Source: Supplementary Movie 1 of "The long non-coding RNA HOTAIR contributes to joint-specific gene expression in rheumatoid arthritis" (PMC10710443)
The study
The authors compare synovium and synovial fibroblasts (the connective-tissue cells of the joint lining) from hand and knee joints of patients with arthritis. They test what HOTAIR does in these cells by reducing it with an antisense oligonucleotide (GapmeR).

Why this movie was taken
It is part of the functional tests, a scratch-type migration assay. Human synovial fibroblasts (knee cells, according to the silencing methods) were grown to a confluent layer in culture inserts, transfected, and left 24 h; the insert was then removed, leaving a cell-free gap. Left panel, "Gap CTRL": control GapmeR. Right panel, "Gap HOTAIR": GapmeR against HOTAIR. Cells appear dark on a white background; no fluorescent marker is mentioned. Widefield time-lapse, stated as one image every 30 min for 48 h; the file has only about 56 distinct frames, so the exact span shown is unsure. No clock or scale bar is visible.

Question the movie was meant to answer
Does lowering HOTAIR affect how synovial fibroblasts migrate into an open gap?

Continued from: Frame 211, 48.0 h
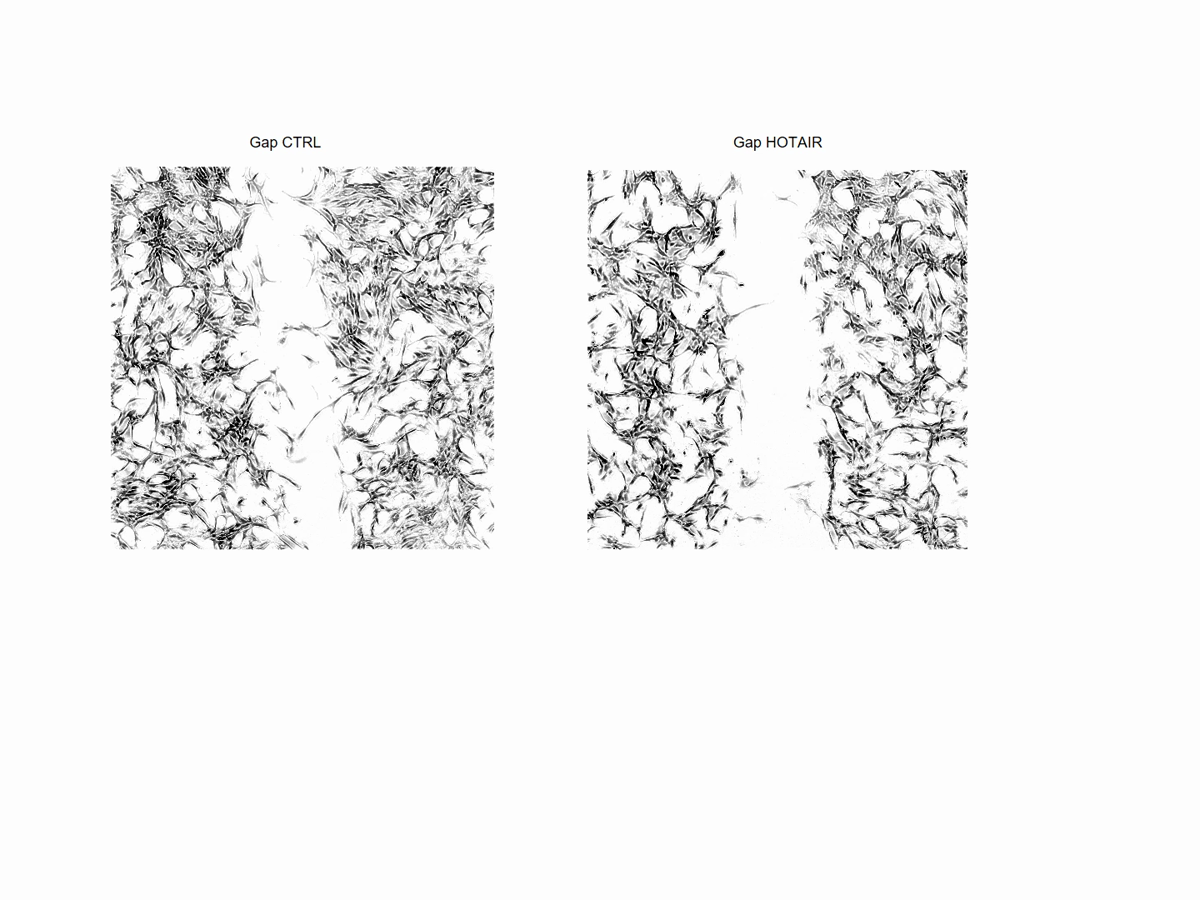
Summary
Synovial fibroblasts cross open substrate by extending an actin-driven process, anchoring it, contracting and releasing the rear. Neighbours and underlying matrix can hold them back. Here those steps rarely added up to net advance. Through about 9 h, cells in both cultures shifted within their layers while the borders stayed nearly still. By 13 h both control and silenced border cells were probing the gap. Control cells then reached out singly or as end-to-end pairs, the first pair by about 14-16 h; one strand detached before 23.8 h, and further cells followed until entry levelled off near 41.6 h. Most detached cells barely travelled, but one crossed roughly half the gap. Silenced cells extended long processes, and a few also left the layer, mostly after 41.6 h. Meanwhile both layers opened into cords around larger holes, the silenced one far more, and control cells packed into radial clusters. Probably cell-cell adhesion and contraction favoured this inward gathering, though neither was visible. Both gaps remained open.

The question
The movie answers this only partly. Cells and their processes occupied about 2% of each gap at 0.0 h and 6% at 13.9 h. Control occupancy then rose to 12% at 23.8 h and 22% at 41.6 and 48.0 h, while the silenced culture reached only 7%, 9% and 8%. That is a clear difference, larger than the 15% wider starting gap would produce. It fits HOTAIR supporting migration of knee fibroblasts, without being required for protrusion, local movement or escape of single cells. However, the layers began almost equally covered, near 90%, and by the end cover had fallen to 78% in the silenced layer against 86% in the control. Fewer or less spread cells could therefore account for part of the lead. Proliferation and death are not reported here, and one culture per condition cannot establish cause. Only 49 distinct images make up the file, so rates are uncertain.

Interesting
First, the silenced layer coarsens much more than the control: the area of its holes roughly doubles, against a rise of about 40% in the control (0.0 versus 48.0 h). Contraction and cell-cell adhesion may outcompete spreading, or cells may be lost or fail to multiply. I am confident of the change, not its cause. Nuclear counts with a death marker would separate cell loss from rearrangement, and myosin inhibition would test contraction, with untransfected cells controlling for transfection. Cadherin-11 blockade would be harder to read, because that cadherin also sits in focal adhesions (PMC4786774).

Second, control cells often go out as end-to-end pairs, at mid-border from about 28 h and from the facing border by 41.6 h, yet no stream forms. Contact guidance or matrix laid down by the leader could align the pair, and slow rear release could stop recruitment; one pair took many hours to break up and detach. I am fairly sure of the pairs, less so of their mechanism. Paxillin imaging, sparse labelling and fibronectin staining would test it.

Third, silenced cells keep a dense, edge-parallel file at one border from about 14 h, which later thickens into a clump even as cells in front of it leave. Knockdown might alter adhesion or contractility there, but a local seeding irregularity is equally plausible. Edge-parallel cells need not be idle: in a collagen gap, fibroblasts migrating along the edge assemble fibronectin that supports closure (PMC4799373). My confidence is low. Replicates matched for density, with a second GapmeR and traction-force measurements, would decide.

